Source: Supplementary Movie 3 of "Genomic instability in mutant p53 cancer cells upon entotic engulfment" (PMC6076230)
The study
The authors mix fluorescent human cancer cells of differing p53 status (mutant p53 or p53 knocked out by CRISPR) and follow cell-in-cell structures, in which one cell is enclosed within another. They ask how these form and what becomes of the two cells.

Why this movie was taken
It is one of a set of time-lapse recordings used to document the fates of inner and outer cells. It shows live A431 cells (human, p53 R273H background) in 2D co-culture. Red is mCherry and green is eGFP; both label whole cells and serve to tell the two populations apart, not to report an activity. The host (outer) cell is red and the internalised cell is green. Which p53 status each colour carries in this movie is not stated. Single panel, fluorescence, Nikon BioStation; the methods give one image every 10 min, but no clock or scale bar is visible in the supplied frames, and the interval of this file is not confirmed.

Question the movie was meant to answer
What happens over time to the internalised green cell and to the red host cell?

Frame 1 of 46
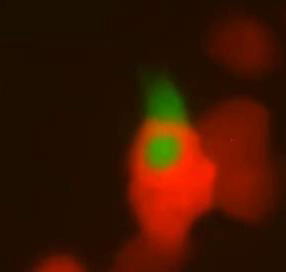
A431 cells are epithelial carcinoma cells that can enclose a living neighbour, and here an mCherry-expressing host already appears to hold a rounded eGFP cell. Such structures can arise by entosis, in which a stiffer, actomyosin-contracting cell pushes through cadherin junctions into a softer partner, or by engulfment; mutant-p53 cells have been seen extending protrusions around living neighbours, and only about half of the captives then died (PMC12218370). The host can fuse lysosomes with the enclosing vacuole and digest the captive, but inner cells may also survive, divide or escape, and a bulky captive can disturb the host's own division. The movie asks which fate each cell meets.

At this moment the inner cell's eGFP is compact, smooth-edged and fairly even, with host mCherry on all sides, so its cytoplasm shows no obvious breakdown, although viability cannot be judged from eGFP alone. Host mCherry is largely missing where the captive sits, so the captive displaces host cytoplasm rather than merely lying above or below it. The host is elongated, brightly labelled and touches dimmer mCherry neighbours, with no sign of rounding or fragmentation. A second, tapered eGFP body abuts the host just beyond the enclosed one. It is probably a separate adherent cell, but it could be an outer portion of the same cell, still entering or leaving through an opening that this widefield view does not resolve.

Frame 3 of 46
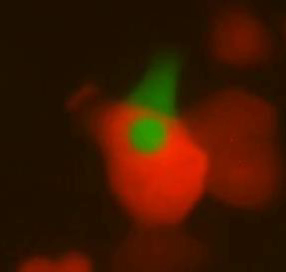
The host is still a motile, adherent cell. It reorganises its shape around its captive, withdrawing the tapered end opposite the eGFP cells while pushing a thin mCherry-filled sheet into free space on the side away from its large neighbour. The sheet appears first, then ends in a brighter bar, probably a ruffle where the lamellipodium folds back. Such a change normally needs Rac- and Arp2/3-driven actin assembly at the front and myosin contraction at the rear, so the burden has not visibly stopped the host's cytoskeleton from working.

The inner cell shifts along with the host body and remains round, similar in size and evenly filled with eGFP. This shared movement strengthens the case for enclosure, and there is still no sign of digestion or escape. The outer eGFP body stays against the host but swings its tapered end independently, which favours a separate motile cell, though a hidden connection cannot be excluded.

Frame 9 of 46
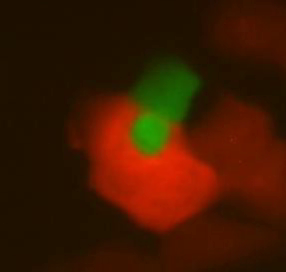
The host keeps spreading and remodelling with its captive in place, so carrying it still has not halted adhesion or actin-driven protrusion. The host's flank briefly narrows, then fills out, and the body becomes broader and more angular. Its slightly weaker mCherry toward the edges probably reflects flattening rather than protein loss. The thin sheet withdraws almost completely before a wider one with a brighter rim returns, which fits repeated cycles of lamellipodial extension and retraction.

The inner cell keeps its size and eGFP signal, with no sign of digestion. Only at the end does it become slightly oval toward the outer eGFP cell, with less host mCherry between them. Host tension or pressure from outside could deform it this way, and early release is possible, but one frame cannot establish that. The outer cell has meanwhile pulled in its taper and become broad and blunt, as a motile cell re-spreading would, yet their closer overlap keeps a hidden connection possible.

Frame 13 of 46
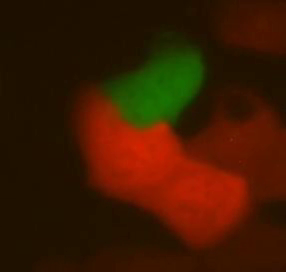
The captive leaves the host's interior, and the host survives its exit. The thin rim of host cytoplasm facing the outer eGFP body opens first, so the round captive sits in a cup; within one frame it loses its roundness and becomes a blunt tip joined to the outer eGFP body. By the end a single bean-shaped mass rests in a shallow notch of the host, with fairly even eGFP and no clear border inside it. The captive probably re-spreads by actin-driven traction once the host's edge gives way, although active expulsion by host contraction would look similar. The mass could be a released cell pressed against a separate eGFP cell, or one cell withdrawing a squeezed, incompletely enclosed part; later separation would decide.

eGFP persists without blebs or fragments, so nothing suggests digestion or death. The host's mCherry leaves no visible empty vacuole. As the captive comes out, a curved seam appears across the mCherry body and two lobes separate at a waist, each with its own textured centre. Their combined mCherry hardly changes and neither lobe rounds, so two cells were probably already packed together rather than one dividing. The lobe carrying the notch is the one that held the captive.

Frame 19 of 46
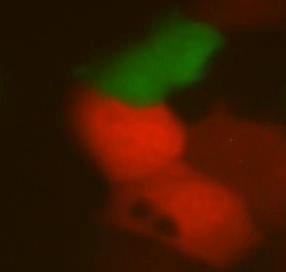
The released eGFP cell behaves as living, motile material. The eGFP mass sends a long taper away from the host, narrowing its contact to a blunt end, then shortens, broadens and spreads back along the host's edge. Such a cycle normally requires actin-driven protrusion and myosin-driven retraction, while the persistent contact suggests cell–cell adhesion. At full stretch it is a single rod, but it then divides at a notch into two lobes, each with its own brighter centre, which suggests two adhering eGFP cells without proving it. The captive does not visibly re-enter.

The mCherry lobes now look like two touching cells: the compact, brighter one keeps the eGFP contact, while the dimmer one flattens beyond an increasingly clear boundary. Neither rounds up as in mitosis, so this looks like resolution of neighbours rather than division.

Late on, the flatter cell spreads a thin margin containing two round mCherry-poor areas. They are probably gaps opening in a stretched sheet, because the outer one arises where the margin was already notched, although fluid-filled vacuoles such as macropinosomes remain possible. Their late appearance away from the exit site argues against the captive's emptied vacuole.

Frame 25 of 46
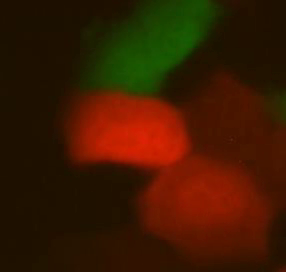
The two mCherry cells pull apart, leaving the former host compact and its neighbour flatter, both alive-looking and touching only at a corner. The thin sheet between them fails by widening holes: the outer hole opens at the margin, while the inner one enlarges until only a faint rim encloses it, and that rim then retracts. Inside the holes mCherry falls to the level outside the cells, which supports gaps right through a stretched lamella, although a vacuole bursting through thin cytoplasm could look similar. Membrane tension and actomyosin pull probably drive the opening. The host's freed edge smooths into a straight, then slightly concave border, as a contractile actin bundle would produce, and the neighbour's mCherry dims as it spreads, consistent with thinning.

The eGFP mass keeps its contact with the host without re-entering. A faint seam between its lobes persists for several frames, strengthening the case for two adhering cells, before they align into one elongated outline extending away from the host. Their number remains unproven, but neither eGFP nor mCherry indicates death.

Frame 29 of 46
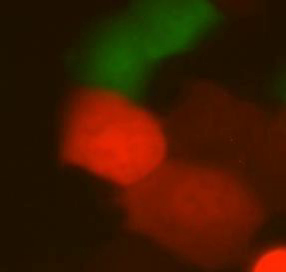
The host draws in its long axis and re-establishes a broad contact with the mCherry neighbour, so their separation was temporary. Its elongated body becomes compact and polygonal over successive frames while the corner contact lengthens into a straight border. Cortical actomyosin contraction, together with spreading cadherin adhesion, could produce this, and the brighter mCherry centre fits a thickening cell body. The host keeps its angular corners and attached edge, so this is not clear mitotic rounding, and nothing suggests death.

The eGFP mass bends at a deepening notch, and each side again has its own brighter centre, as two cell bodies with separate nuclei would. This further favours a released captive adhering to another eGFP cell, though a single bent cell is not excluded. The lobe touching the host narrows its contact without re-entering.

A very bright, smooth, rounded mCherry body arrives beside the flatter neighbour; it could be a loosely attached, mitotic or dying cell.

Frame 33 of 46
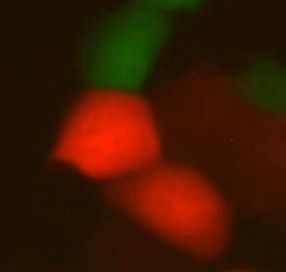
The flatter mCherry neighbour gathers itself in. It stays broad while its outer edge rounds, then within the last frame becomes a compact, tapered body, leaving only a dim, thin margin toward the host. Such shortening fits actomyosin contraction with release of substrate adhesions. Its brightening probably reflects thickening rather than new mCherry. Early mitotic rounding is possible, but the cell remains elongated.

The host stays attached and intact, drawing out a pointed corner beside a concave free edge, as a contractile border between adhesions would.

The eGFP mass now resolves into two cells: a distinct seam persists as the farther cell slides away, leaving the nearer one with a smooth, continuous outline. Neither lobe rounded up beforehand, so this is separation of two existing cells rather than a division, and it supports a released captive that had been adhering to another eGFP cell. The nearer cell, probably the former captive, meets the host along a short, straight border, consistent with a junction under tension. It keeps its eGFP and does not visibly re-enter.

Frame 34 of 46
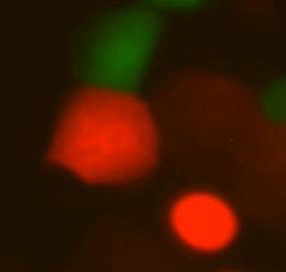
The flatter mCherry neighbour completes its retraction and rounds up, most likely to enter mitosis. Within one frame its tapered body becomes a compact, smooth, nearly spherical cell, and its margin no longer reaches the host. This makes the frame 33 contraction look more like the start of rounding than ordinary motile shortening. In other animal cells, Cdk1 activity dismantles most focal adhesions while RhoA-driven cortical actomyosin and osmotic pressure round the cell. Its much stronger mCherry fits the same cytoplasm stacked into a thicker body, but the saturated signal hides any chromosomes or blebs. Detachment or early death could look similar; a division into two re-spreading daughters would decide.

The host stays attached and angular. Its side facing the neighbour becomes free and softly rounded, and its mCherry weakens at the edges, probably through slight flattening. The probable former captive keeps its straight border with the host and its eGFP, without re-entering.

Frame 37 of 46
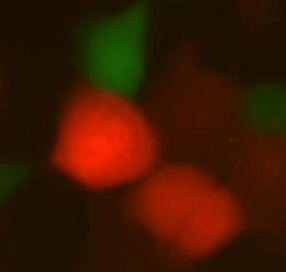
The flatter mCherry neighbour completes cell division, confirming that its rounding was mitotic rather than detachment or death. It stays a bright sphere for two frames, becomes two touching round daughters in the next, then both flatten side by side with a faint cleft between them. Cleavage is normally driven by an RhoA-controlled actomyosin ring between the separating chromosomes, which mCherry does not show. As the daughters probably rebuild adhesions and push out actin-rich margins, their mCherry dims because the cytoplasm thins. The cleft marks their new border, though a midbody bridge may still link them. Such full re-spreading within one frame would be fast for 10 minutes, so the file's interval may be longer.

The host does not divide. It keeps its contact with the probable former captive, which stays outside with its eGFP intact. In the last frame, the host's concave edge bulges outward and its centre brightens, suggesting contraction and thickening; early mitotic rounding is possible but unproven.

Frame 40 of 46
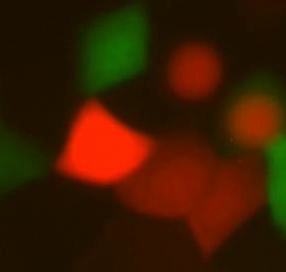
The host contracts and nearly lets go of the probable former captive. It thickens over two frames, its mCherry saturating, then becomes angular with a concave free edge between pointed corners, as actomyosin tension between remaining adhesions would produce. Withdrawal of its margins into a thicker body also fits the start of mitotic rounding, but its pointed attachments show that rounding is not complete. In the last frame, the eGFP cell draws in its taper and the straight junction shrinks to about a point, so either cell's pull may have broken cadherin contacts. Both stay intact.

The neighbour's daughters keep flattening, and their cleft deepens as the farther one grows a pointed end. The nearer daughter meets the host, rebuilding an mCherry contact.

Two other flat mCherry cells round up, one after the other, and brighten as they thicken, probably entering mitosis, though detachment or early death is possible. The first ends against a faint eGFP cell whose signal overlaps it and partly surrounds it. This could be early engulfment with the colours reversed, but simple overlap in depth is equally possible.

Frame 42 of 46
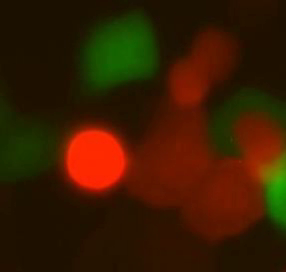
The host rounds up completely, most likely entering mitosis long after losing its captive. Its pointed corners vanish within one frame, and it stays a smooth, saturated mCherry sphere through the next, as expected when focal adhesions disassemble and cortical tension rises. The contraction and thickening that came before were probably the prelude. Detachment or early death remains possible until daughters appear. Rounding also breaks the last contact with the probable former captive, which stays adherent, blunts its taper and keeps its eGFP.

The isolated round mCherry cell splits into two round daughters, which then elongate and dim as they begin re-spreading, confirming division. The host neighbour's nearer daughter spreads toward them and the farther one broadens.

The other rounded mCherry cell lengthens and dims without a clear second daughter. The faint eGFP cell curves around one side, and its eGFP is now reduced where the mCherry cell sits, so the mCherry cell increasingly indents it rather than just lying over it. The mCherry cell still extends past this cup to overlap the brighter eGFP cell, so this is partial wrapping, not enclosure.

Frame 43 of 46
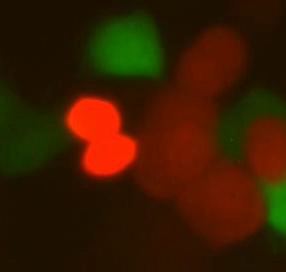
The former host divides, which confirms that its rounding was mitotic rather than detachment or early death. Within one frame its sphere becomes two lobes of nearly equal area meeting at a waist, as expected when an RhoA-driven actomyosin ring cleaves between separated chromosomes. Saturated mCherry hides the chromosomes and could conceal a thin cleft, so complete separation is not yet shown. The lobes' flattened, slightly angular outlines suggest that re-spreading is beginning. In other systems a retained captive can block host cytokinesis and promote aneuploidy (PMC10907354); this host had already released its captive, so its two-way division shows that earlier enclosure did not stop it dividing, but not that it could divide around a captive.

The probable former captive stays clear of the dividing host, compact and with its eGFP intact, so both partners appear to survive.

The daughters of the isolated mCherry cell flatten and dim further, their border fading. The other formerly rounded mCherry cell now abuts the bright eGFP cell with less overlap, while the faint eGFP cell still cups part of its border. The open cup, and the part lying outside the field, leave enclosure unproven.

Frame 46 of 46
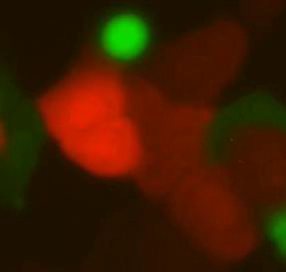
The former host's daughters re-spread as two adhering cells, completing the division begun in frame 43. As their outlines broaden and become angular, mCherry falls from saturation, fitting thinning cytoplasm, and a faint cleft emerges between them. Their new border probably re-forms cadherin junctions, although a midbody bridge could remain.

The daughter nearer the probable former captive spreads back to its edge, renewing contact without enclosing it. That eGFP cell first draws out a point on its far side, then within the last frame becomes a compact, smooth, much brighter sphere. Mitotic entry is likely: cortical actomyosin tension and loss of adhesions would round and thicken it, concentrating eGFP in projection. Detachment or early death could look the same, and the movie ends before daughters could decide.

Thus the host survives release and divides, while the captive stays outside, its eGFP retained and its final fate open. The other rounded mCherry cell flattens and dims in the open notch of the faint eGFP cell, with almost no eGFP overlapping it, which looks more like a neighbour spreading against a curved border than a captive.

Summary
A431 cells adhere, pull on one another and migrate, and those forces probably let a living neighbour enter a host and leave again. Times are frame numbers: the authors describe the escape as coming after 8 h, whereas 46 frames at 10 minutes would span only 7.5 h, so frames are probably 45–60 minutes apart if that clock starts with the movie. From frame 1 to about 8, a rounded eGFP body displaces the cytoplasm of an mCherry host that still crawls and ruffles. The host's thin outer rim gives way at frames 9–10, and by 11 the captive has merged with an outer eGFP mass, leaving no visible vacuole. That mass shows two lobes from frame 18 and resolves into two adhering cells by 30–33, without prior rounding. The captive was therefore probably a separate cell, and its diameter, about nine-tenths that of the rounded eGFP cell in frame 46, suits a whole cell rather than a small lobe.

The mCherry body also proves to be two cells, whose seam appears at frame 11. The host then rearranges its contacts with this neighbour, which rounds at frame 34 and has divided by 36. The host contracts by frame 40, is round at 41–42, cleaves at 43 and has two re-spreading daughters by 46. Mitotic rounding normally reflects loss of adhesions and rising cortical tension. The probable former captive stays outside, bright with eGFP, and itself rounds up in frame 46.

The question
The internalised cell is released rather than digested, and the host survives and divides in two. Frames 1–8 show apparent enclosure, 9–11 the exit, and 41–46 host rounding, cleavage and two daughters. The captive never blebs or fragments, as a dying captive does in a companion movie. Release is a known outcome: in MCF7 and MCF10A cultures, 12–18% of internalised cells escaped and could divide afterwards (PMC10907354). The movie therefore answers clearly for the host, provided that the mCherry cell bearing the exit notch at frames 11–13 is the one that held the captive, and partly for the captive. Widefield imaging cannot prove that enclosure was complete, the captive's identity is uncertain while the two eGFP cells are merged, and its final rounding could be mitosis, detachment or early death. The movie cannot link either fate to p53, since the colours' genotypes are not stated, and one pair gives no frequencies. Nor does release guarantee a normal host division: the authors describe another host that divided in three after releasing its captive.

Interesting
First, several neighbours divide close together (frames 34–46), and the host rounds only after its contact with the probable captive shrinks. Mechanical release or shared lineage could time mitosis, but chance is equally likely, and early rounding could itself have broken the contact; low confidence. FUCCI reporters, lineage tracking and comparison with hosts that keep their captives would test this.

Second, round mCherry-poor areas open in the lamella between host and neighbour (frames 19–23), fall to the level outside the cells, and the sheet then retracts; a similar hole appears in a thin mCherry neighbour at frames 12–14. Tension may tear thin cytoplasm into holes that cells survive; moderate confidence in gaps, since bursting vacuoles could look similar. In endothelial cells, comparable tunnels are edged by an actomyosin cable that limits their widening (PMC5490010). Confocal imaging with membrane and F-actin markers, with and without myosin inhibition, would distinguish the explanations.

Third, a faint eGFP cell cups a rounded mCherry cell at frames 39–42 and still forms a crescent beside it, now flattened, at 46. From about frame 42 its eGFP is largely missing where the mCherry cell sits, so simple overlap does not explain the later cup. Cells can enter neighbours during or just after mitosis (PMC5505699), and a companion movie shows a daughter taken up this way with host signal closing all round it. Here the visible cup never closes, so abortive engulfment or ordinary neighbours with a curved border are both possible; low confidence. Confocal z-stacks with cadherin and membrane labels would show whether any vacuole encloses the mCherry cell.

